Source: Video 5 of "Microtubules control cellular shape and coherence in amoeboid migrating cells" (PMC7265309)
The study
The authors film mouse dendritic cells, large immune cells that move in an amoeboid way, in microfabricated channels, collagen gels, under agarose and in ear skin, and test what microtubules and actomyosin contractility do during migration.

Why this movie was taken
It compares drug treatments in a path choice device, where one straight channel meets a junction and splits into four paths (channels 4 µm high, 8 µm wide, with constrictions of 2 to 5 µm). Cells migrate toward a soluble gradient of the chemokine CCL19. Three panels, left to right: untreated control; nocodazole (depolymerizes microtubules); Y27632 (inhibits the kinase ROCK, which promotes actomyosin contraction) plus nocodazole. Green is probably Lifeact-GFP (F-actin), as in the matching figure; blue is probably a nuclear dye, but the caption names neither. The grey background shows the channel walls. One frame per 60 s; clock in min:s, 00:00 to 75:00. The caption gives a 10 µm scale bar. Arrowheads may be added by the authors.

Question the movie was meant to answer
How do cells under each treatment behave, in shape and movement, before, at and after the junction?

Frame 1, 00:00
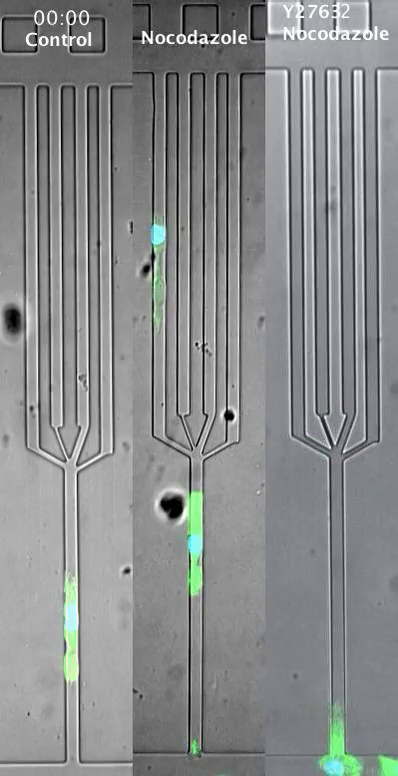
Dendritic cells carry the receptor CCR7 and crawl up CCL19 gradients, here presumably toward the far ends of the four paths. In confinement they need little adhesion: actin polymerization pushes the front forward, while myosin II contraction squeezes the rear and helps move the nucleus, the bulkiest part. At a junction a cell can send arms into several paths, so it must keep one and retract the rest to stay in one piece. Microtubules probably help coordinate this. In other cells, depolymerizing them with nocodazole releases GEF-H1, which activates RhoA and ROCK and raises contractility. Adding Y27632 therefore tests whether nocodazole's effects come from excess contraction.

The cells start at different stages. The control cell is stretched along the stem channel, its nucleus mid-body, with the junction still ahead. Under nocodazole, one cell fills the stem just short of the junction with a blunt, F-actin-rich end (if the label is Lifeact). Another already lies in an outer path, its nucleus near the end closer to the presumed source and a thin body trailing, so losing microtubules has probably not prevented passage. A third is just at the entrance. The doubly treated cell has pushed an actin-rich protrusion into the stem while its nucleus remains at the mouth. One frame cannot show speed or direction.

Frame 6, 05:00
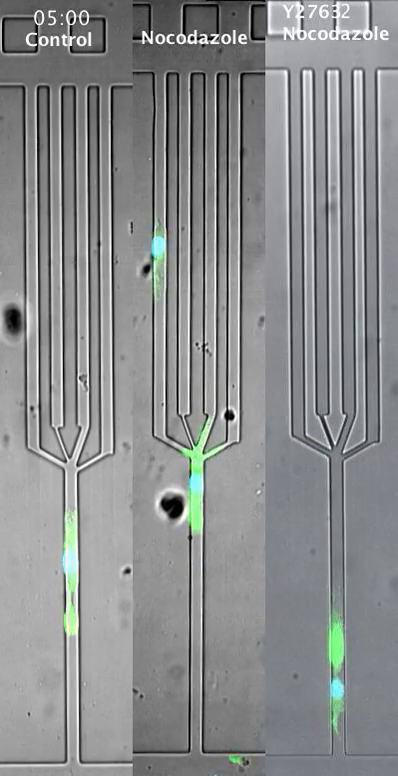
Loss of microtubules has not stopped these cells moving, but it may destabilise their direction. The nocodazole cell in the stem barely advances at first, then speeds up. On reaching the junction at about 4 min it bursts into several arms, and by 5 min F-actin-rich protrusions enter at least three paths, the longest in an inner one. Its nucleus is still in the stem, so no path is chosen yet.

The outer-path nocodazole cell jumps forward within a minute, then its nucleus drifts back toward the junction and its body shortens. Lost polarity is one explanation, excess contraction another. This weakens my earlier inference from its shape that it had passed the junction. The small protrusion at the entrance has withdrawn.

The control glides steadily at roughly 6–7 µm/min (scaled from the channel width). The doubly treated cell pulls its nucleus inside and travels a little faster, with a large actin-rich front and tapering tail, so strong ROCK activity is probably dispensable for entry.

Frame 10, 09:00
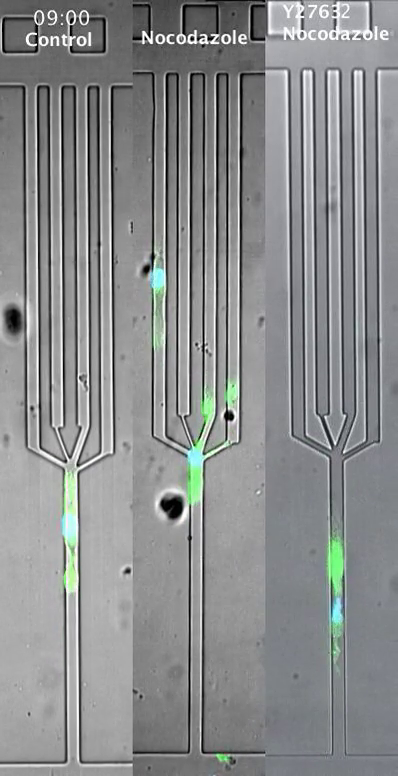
The nocodazole cell is narrowing its choice of path without resolving it. It withdraws the arm toward the outer path on one side by 6 min, yet the inner arm and the opposite outer arm both keep growing. By 9 min both carry F-actin-rich tips at similar distances, the outer one joined by a thin, faint link, while the nucleus and bulky rear have only just reached the fork. Retraction therefore works, but the arms are probably poorly coordinated.

The other nocodazole cell has now backtracked about 20 µm, away from the presumed CCL19 source, pausing around 7–8 min. The end I called trailing is now leading, so this looks like a polarity reversal rather than simple shortening.

The control advances at 5–6 µm/min, its front just meeting the fork. The doubly treated cell's nucleus travels about twice as fast. From about 7 min it narrows toward the actin-rich front, as if pulled from ahead, though squeezing from behind cannot be excluded.

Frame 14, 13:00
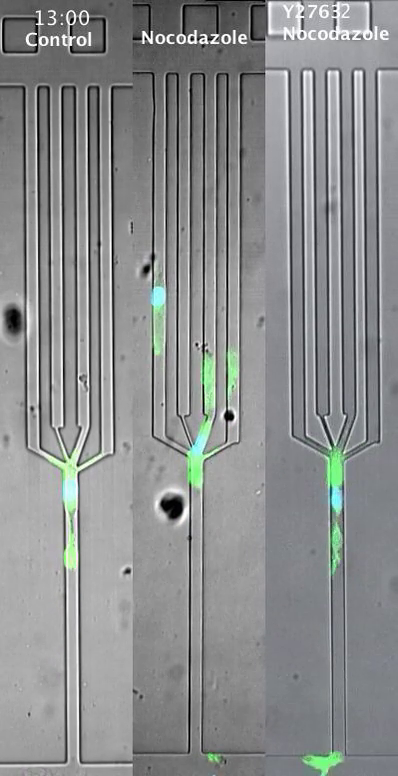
The nocodazole cell at the fork is committing its nucleus to the inner path: by 11–13 min the nucleus slides into the inlet, visibly the widest of the four, and stretches, while the rear in the stem shortens only slightly. Yet the outer arm does not give way; its actin-rich tip advances almost as far as the inner one, although the link in its inlet is faint and incomplete. Nuclear commitment therefore has not triggered retraction here. Without microtubules, the losing arm may not receive, or may not respond to, a retraction signal.

The backtracking cell's junction-directed end shoots out by 10 min, withdraws, then repeats more weakly, while its nucleus retreats about 10 µm without ever turning back. Its front is unstable, but the reversed polarity is holding.

The doubly treated cell reaches the fork at about 16–17 µm/min, roughly three times the control's speed, so ROCK-driven contraction is not limiting in the straight channel. The control now also extends short arms into several inlets, so branching itself is normal; how the arms are resolved is the test.

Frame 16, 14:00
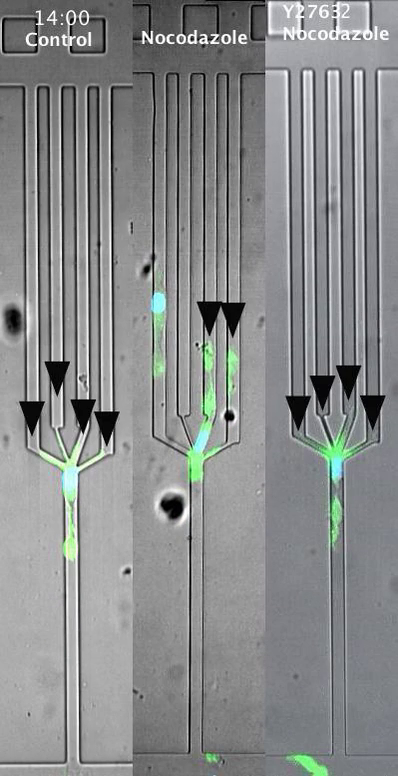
Control and doubly treated cells are both probing the whole junction before committing their nuclei, as the authors' arrowheads underline: four short arms each, against two long ones under nocodazole. The doubly treated cell fans F-actin (if the label is Lifeact) into all four inlets within this minute, though only partway into the narrowest. Its nucleus covers nearly 20 µm to reach the fork and its tail follows, so neither microtubules nor strong ROCK activity seems necessary for starting exploration. The control does the same more slowly, its nucleus just arriving at the fork.

The nocodazole cell's difference is thus persistence rather than branching. Its rear shortens by about 5 µm and its inner arm thins mid-length, but both tips still creep forward. F-actin signal now reaches further along the outer inlet, supporting continuity with that arm.

The other nocodazole cell again extends about 15 µm toward the junction, its nucleus following by about 4 µm; repeated bursts are producing net backtracking.

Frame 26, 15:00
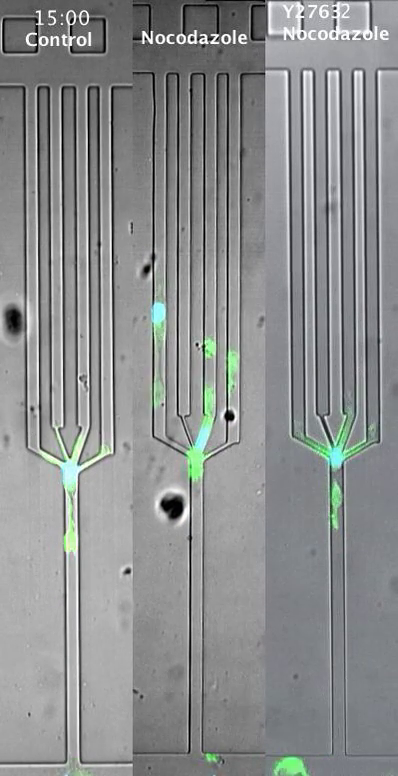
The nocodazole cell at the fork is probably coming apart at its outer arm. The F-actin signal (if Lifeact) that crossed the outer inlet a minute ago has gone beyond a stub at the fork, leaving that arm's tip stalled with no visible link to the body. The inner arm, thinned mid-length, also shows a gap of about 14 µm, but this path holds the nucleus, which barely moves, and the gap alone does not prove a break. Fronts that keep pulling or contract locally without coordination could snap such links, though a thread too faint to see may remain.

The other nocodazole cell bursts about 18 µm further toward the junction, its nucleus following by about 6 µm, so backtracking persists.

The control stays coherent: its nucleus edges into the fork while its arms hold or lengthen slightly. The doubly treated cell gathers its nucleus into the junction while three arms grow, the one in the widest inlet by about 10 µm. The fourth stays a stub in the narrowest inlet, so no arm has yet been given up.

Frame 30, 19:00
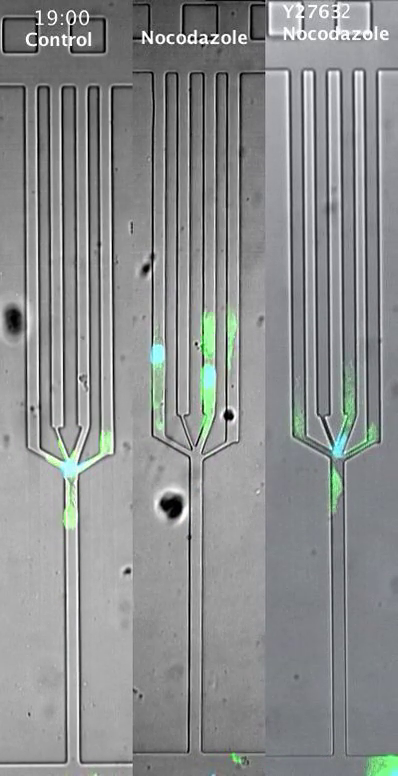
The nocodazole cell at the fork has now probably broken in two. Its nucleus clears the inner inlet by 17 min, turns compact again and moves about 40 µm in four minutes; its rear leaves the fork by 18 min. The outer piece has no visible nucleus, yet its tip advances about 25 µm, mostly after 17 min, with no signal linking it back since 15 min. Such a fragment may carry its own actin machinery, so migration can probably run locally without the nucleus. The inner arm, by contrast, stays joined: its gap closes by 16 min, its tip pulling back before surging forward again.

The other nocodazole cell backtracks another 25–30 µm, still in bursts.

The control's inner arms retract after one briefly extends, while one outer arm grows and the tail shortens about 15 µm, suggesting arms compete as one system. The doubly treated cell instead keeps three long arms, lengthening one outer and one inner arm by about 20–25 µm, while its nucleus only edges into the widest inlet. After its rapid run, this slowing may reflect weak contraction at the constriction, but the control nucleus also lingers.

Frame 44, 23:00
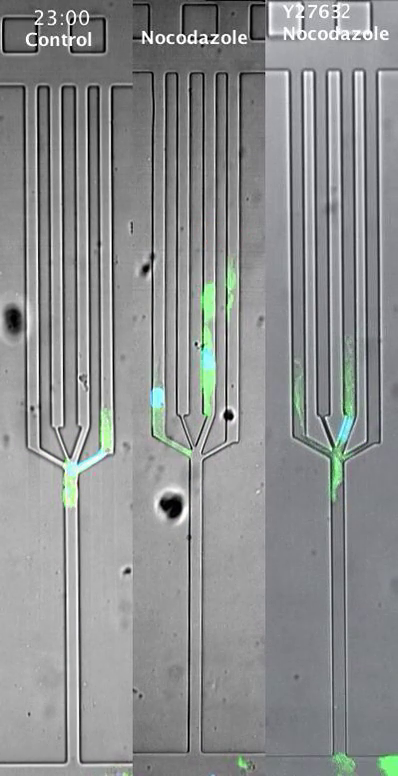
The control cell has narrowed its choice: by 21 min all but one outer arm have shrunk back to the fork, and the nucleus is stretching into that arm's inlet, one of the two narrower ones. The arm lengthens about 13 µm as the tail shortens similarly, so front and rear remain coordinated, but the nucleus has not yet passed.

The nocodazole cell's separation now looks firmer. The outer piece, still without a visible nucleus, moves bodily about 30 µm, front and rear together, so fragmentation is the likeliest reading; the authors' arrowheads mark both tips. In the inner path, the tip surges about 30 µm by 21 min, opening a wide gap in F-actin signal (if Lifeact). It then retreats as signal extends from the nuclear part, closing the gap, so a faint link probably survived. The nucleus gains only about 10 µm. The other nocodazole cell backtracks nearly 30 µm, its leading end squeezing through the inlet to the fork.

The doubly treated cell withdraws one outer arm by 23 min. The opposite one thins but lengthens by about 18 µm, so it is being stretched, not retrieved, while the nucleus slides about 10 µm into the widest inlet. Some retraction therefore proceeds without microtubules or strong ROCK activity.

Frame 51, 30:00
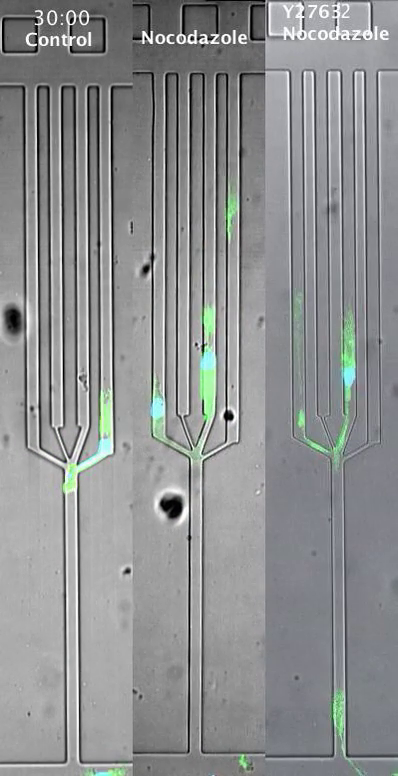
The doubly treated cell now fails to give up its losing arm. Its nucleus clears the inner inlet by about 28 min and gains roughly 33 µm overall, yet the opposite outer arm lengthens by about 50 µm, becoming faint mid-length as it stretches. Weak contraction may help explain this, although the trailing body in the stem shortens normally. A second cell enters the stem with an F-actin-rich front (if Lifeact) and a thread-like tail.

Under nocodazole, the inner tip retreats about 40 µm by 26 min, merging with the nuclear part, which confirms their link. It then re-extends about 20–25 µm, leaving the nucleus with no net progress. Meanwhile the nucleus-free outer piece travels about 45–50 µm, supporting autonomous motility. The backtracking cell stalls at the fork, probing the stem by 24 min and withdrawing.

The control stays in one piece: its elongated nucleus bulges out of the inlet while front advance (about 14 µm) roughly matches tail shortening.

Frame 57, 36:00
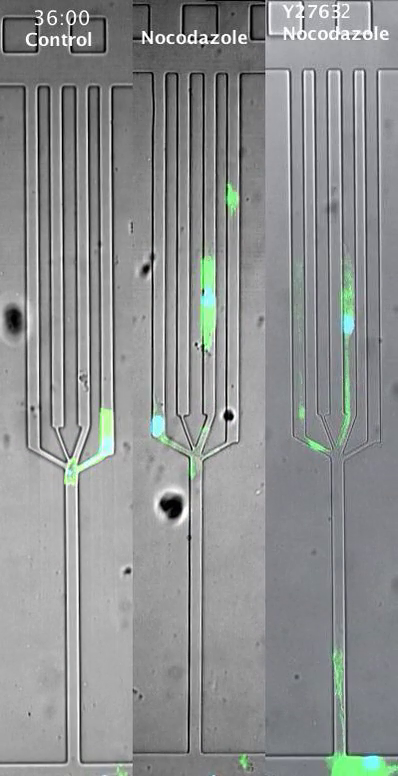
The doubly treated cell probably breaks at the fork as the interval ends. Its nucleus gains about 30 µm up the inner path while the losing arm's tip still creeps about 15 µm up the outer one, so one body is pulled two ways. The F-actin bridge (if Lifeact) joining the two through the fork is bright until 34 min, thins at 35 and is gone by 36, leaving the arm's base alone in its inlet. A thread too faint to see may remain. The following cell's "tail" may instead connect its front to a nucleus-bearing body now at the mouth.

The nocodazole cell in the inner path now moves as one unit: its tip surges by 31 min, the gap refills, and nucleus and rear then advance about 40 µm. Front and rear can therefore couple without microtubules, though in bursts. The nucleus-free outer piece gains about 10 µm, then stalls and compacts, its tip slipping back, so its motility is not sustained. The backtracking cell resumes: its nucleus moves about 10 µm toward the fork and it extends about 30 µm into the stem, then retracts, probing an inner inlet by 36 min.

The control pauses: its front retracts about 13 µm while its nucleus lingers at the inlet bend.

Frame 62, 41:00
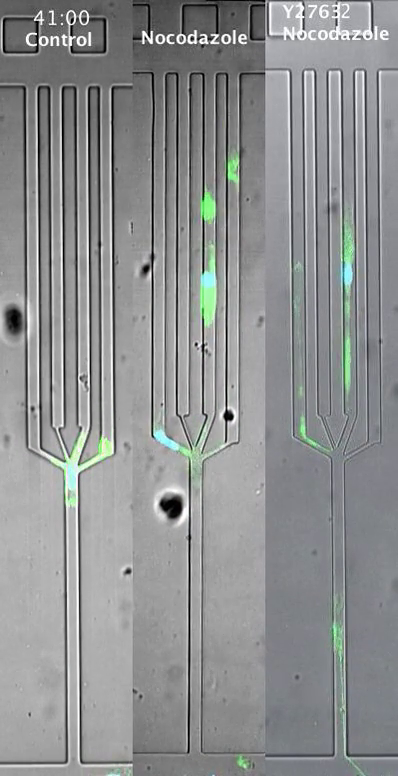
The control cell reopens its choice rather than completing it: the front retracts about 15 µm, the nucleus backs out of the outer inlet to the fork by 41 min after some 18 min there, and the rear re-extends down the stem. Short arms probe the other inlets again, most strongly the neighbouring inner one. Front, nucleus and rear reverse as one body.

The doubly treated cell's two parts now behave separately, supporting breakage. Its nucleus gains about 30 µm and its tail leaves the inner inlet by about 39 min, while the outer piece stalls; the piece's base spreads briefly into the fork at 37–38 min without rejoining. Weak contraction probably lets arms stretch without being recovered. The following cell's front advances as its nucleus-bearing body leaves the mouth, an oblique F-actin thread (if Lifeact) supporting their connection.

Under nocodazole, the inner tip surges about 40 µm but the nucleus only 11 µm, and a gap in signal reopens behind the tip, so coupling was transient. The nucleus-free piece resumes, gaining about 20 µm. The backtracking cell's nucleus stretches into its inlet toward the fork while its arms probe the stem and two other inlets.

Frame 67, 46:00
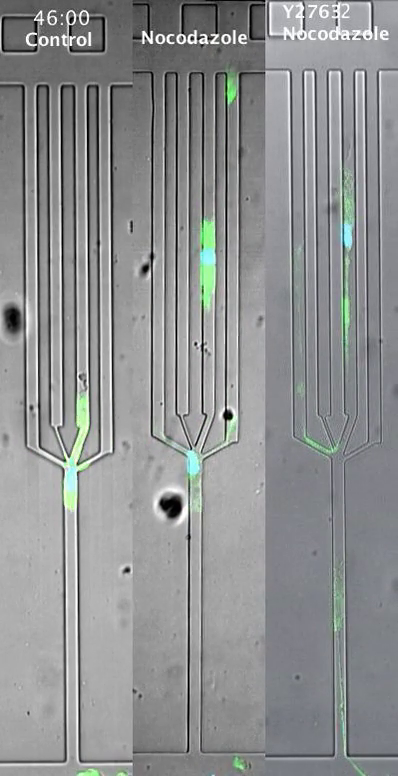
The control cell switches paths as a unit, after exploring the whole junction again. At 42–44 min it has arms in all four inlets; by 46 min the outer arms and the one in the narrowest inlet are stubs, while the arm in the widest inlet thickens and has gained roughly 25 µm. Its nucleus waits just below the fork, so arm selection again precedes nuclear commitment.

Without microtubules, the nucleus-free piece travels about 50 µm to the end of its path, a steady run at some 10 µm/min toward the presumed CCL19 source. Actin-driven polarity therefore probably needs neither nucleus nor microtubules locally; whole-cell coordination is what suffers. The inner-path cell recoils instead: its tip retreats about 25–30 µm, fuses with the body by 44 min and re-extends slightly, while the nucleus gains only 14 µm. The backtracking cell sends a long arm into the opposite outer path, then partly retracts it; its nucleus pops out into the fork in the last minute.

The doubly treated nucleus advances about 24 µm. The abandoned piece dims, and its F-actin-rich base (if Lifeact) spreads from its inlet across the fork, with no link to the nucleated part visible. The following cell's front gains about 20 µm, its thread still reaching the mouth.

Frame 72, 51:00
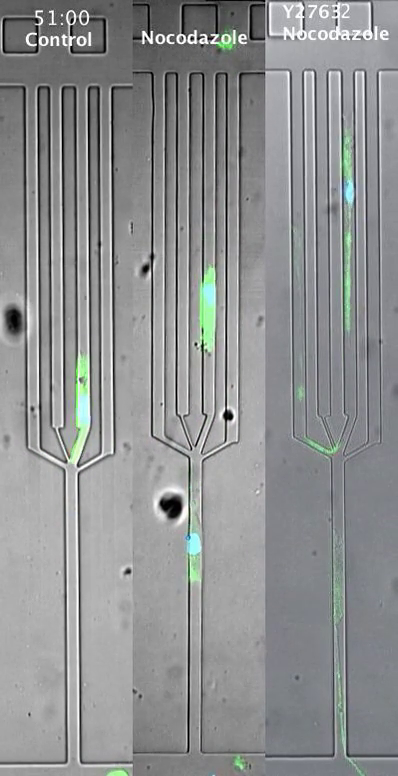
The control cell has now completed the switch: its nucleus enters the inner inlet at about 47 min and is fully through by 51 min, moving about 45 µm, after some 18 min in the outer inlet without passing. The last stubs retract and the rear leaves the stem, so front, nucleus and tail resolve together. In other work, leukocytes use the nucleus to gauge pores and select larger ones [PMC12307229]; the inlet it passes is visibly the widest of the four, and the outer one is among the two narrowest.

Without microtubules, both nucleated cells now migrate away from the presumed CCL19 source. The inner-path cell reverses bodily by about 25 µm. The backtracking cell withdraws both outer arms while its nucleus runs about 47 µm down the stem; losing arms can therefore be retracted, and the failure is intermittent. The nucleus-free piece exits its path by 48 min, still cohesive.

The doubly treated nucleus advances steadily, about 26 µm, while its abandoned piece stays stretched between a faint tip in the outer path and a base hooked across the fork. The following cell's faint leading edge gains about 20 µm.

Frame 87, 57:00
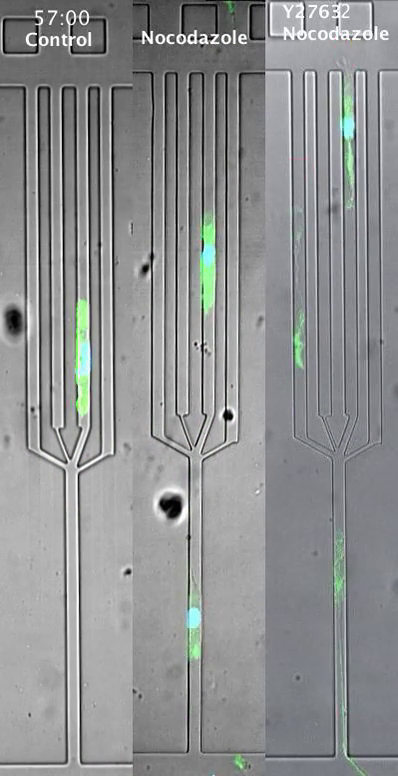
The piece abandoned by the doubly treated cell springs free of the fork. At 54–55 min its F-actin-rich base (if Lifeact) jumps nearly 30 µm to its inlet's far end, then keeps going, about 70 µm in all by 57 min, while its tip barely moves. It has no visible nucleus; release of a stretched, anchored rear, local actin forces or residual contraction could each explain this. The authors' arrowheads mark its tip and that of the nucleated piece, supporting fragmentation. The nucleated part advances about 38 µm, recovers its long tail and pushes its front out beyond the path's end. The following cell's leading edge slows as the denser F-actin behind it catches up.

Without microtubules, the inner-path cell reverses polarity again: its front extends first, then nucleus and rear follow, gaining about 23 µm. The backtracking cell continues steadily the wrong way, about 45 µm down the stem, so polarity can persist but be misdirected.

The control moves as one body: front, nucleus and rear each advance about 30 µm.

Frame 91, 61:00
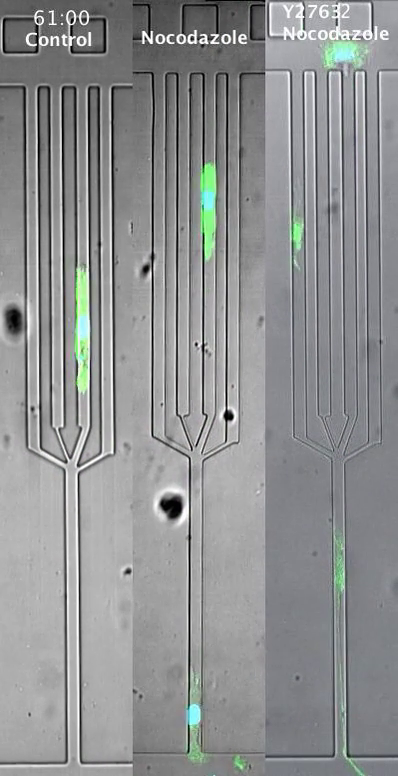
The piece severed from the doubly treated cell is pulling itself together more than advancing. Its rear travels about 60 µm up the outer path while its faint tip gains only about 12 µm, leaving a compact F-actin-rich body (if Lifeact) with a short tail and no visible nucleus. Contraction or recoil toward an anchored tip therefore fits this stretch better than tip-driven migration. ROCK inhibition may leave some contractility, since the nucleated part also recovers its tail as it exits, its nucleus moving about 45 µm. Released from confinement, that part rounds out behind a broad F-actin fan. The following cell's front is stalled.

Without microtubules, the inner-path cell is now well coupled: front, nucleus and rear each gain about 30–35 µm, with brief shortening before the front surges again at 61 min. The backtracking cell runs about 60 µm the wrong way and its leading end reaches the stem's mouth, so whole-cell polarity survives but ignores the presumed gradient. The control advances more slowly, its nucleus gaining about 20 µm, still in one piece.

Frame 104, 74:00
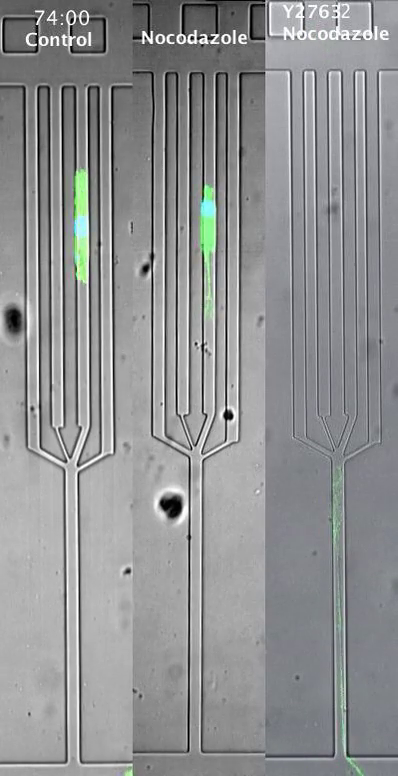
The nucleus-free piece from the doubly treated cell now truly migrates, front and rear together. It covers about 90 µm to its path's end by 67 min, at about 15 µm/min, then spreads in the open space and leaves, as the nucleated part does. Actin-driven polarity can therefore probably be rebuilt locally without a nucleus, microtubules or strong ROCK activity. The following cell resumes, its front gaining about 40 µm to reach the fork while its thread still reaches the mouth; no nucleus has entered.

Without microtubules, the inner-path cell reverses again. Its nucleus advances about 26 µm until 64–65 min, then drifts back about 32 µm. From 67 min its former rear throws out a thin, F-actin-containing arm (if Lifeact) toward the junction, so the good coupling was temporary. The backtracking cell exits the stem by 65 min, completing its wrong-way run.

The control's front, nucleus and rear each gain about 60 µm at a steady 4.5–5 µm/min.

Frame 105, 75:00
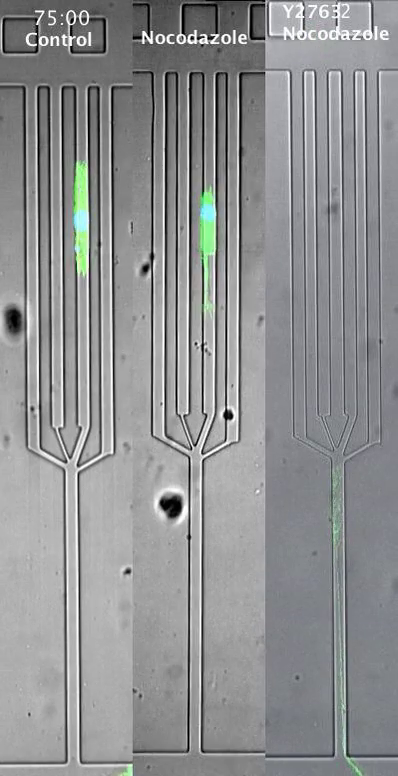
The last minute changes little, but it repeats the main contrast: the control's ends move together, while the nocodazole cell's polarity stays unsettled. The control's front and rear each advance about 5 µm and its nucleus about 4 µm. Under nocodazole, the nucleus drifts another 3 µm toward the junction as the opposite end pulls back. The thin arm thickens at its base, though its tip slips back slightly, so the reversal is tentative. The doubly treated follower holds at the fork, its nucleus still not in the stem.

Across the movie, losing microtubules spared movement and branching but made arm retraction and polarity unreliable, leading to reversals and probable fragmentation. ROCK inhibition coincided with fast, directed travel but also a probable break, so excess contraction may explain the reversals better than the failure to stay whole. Microtubules probably coordinate distant arms, perhaps by timing local contraction. With so few cells, and no Y27632-only panel, these remain suggestions.

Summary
Dendritic cells push forward with actin and contract to retrieve their rear and losing arms; at a junction, several fronts compete within one body. The control reaches the fork at 13–14 min with four short arms, keeps one outer arm by 21 min, backs out by 41 min, re-explores all four inlets, then switches to an inner path, the widest inlet. Its nucleus is through by 51 min, and it advances as one body to 75 min.

Under nocodazole, one cell grows two long arms by 9 min and probably breaks at 14–15 min. Its nucleus-free piece exits by 48 min, while the nucleated part repeatedly reverses. Another cell backtracks out through the stem by 65 min.

With Y27632 plus nocodazole, the cell enters readily, explores four inlets at 14 min and clears one by 28 min. A losing arm stretches and probably separates at 35–36 min. Both pieces later reach their path ends. Microtubules therefore probably coordinate distant parts rather than power movement.

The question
The movie answers partly. The behaviours are clear, but there are only one to three cells per treatment. Before the junction (00:00–13:00), all treatments move; the control is steady, nocodazole cells are bursty and the doubly treated cell is fastest. At it (14:00), all branch, but the nocodazole cell keeps two long arms. Afterwards, the control stays whole through its switch (30:00–51:00), nocodazole cells reverse or probably fragment (14:00–75:00), and the doubly treated nucleated part advances directly while a losing arm probably detaches (35:00–61:00). Excess contraction may therefore explain unstable polarity, but fragmentation persists. The authors' straight-channel movie fits this: its nocodazole cell oscillates, while the doubly treated one keeps going. Without a Y27632-only panel, causes remain unseparated.

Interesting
1. Nucleus-free pieces run about 10–15 µm/min toward the presumed CCL19 source. They may carry complete polarity machinery. I am confident they move, less so that they are guided. Test: make nucleus-free fragments and reverse or flatten the gradient.

2. The control nucleus spends about 18 min in one of the two narrower inlets, withdraws, then passes the widest in about 4 min; the other two nuclei that went up from the fork also took the widest. The nucleus may veto a path its front has chosen, consistent with leukocytes using it to gauge pores [PMC12307229]. This is tentative from three cells, and inlet angle differs as well as width. Test: vary inlet size independently of angle, and soften nuclei by depleting lamin A/C.

3. One nocodazole cell keeps backtracking through the fork and out of the stem, away from the presumed source. Polarity may persist while losing its link to chemokine sensing. The direction is clear; the cause is not, since excess RhoA activity, altered CCR7 trafficking or a weak local gradient could all contribute. Test: image CCL19, CCR7 and RhoA activity together, with and without GEF-H1.

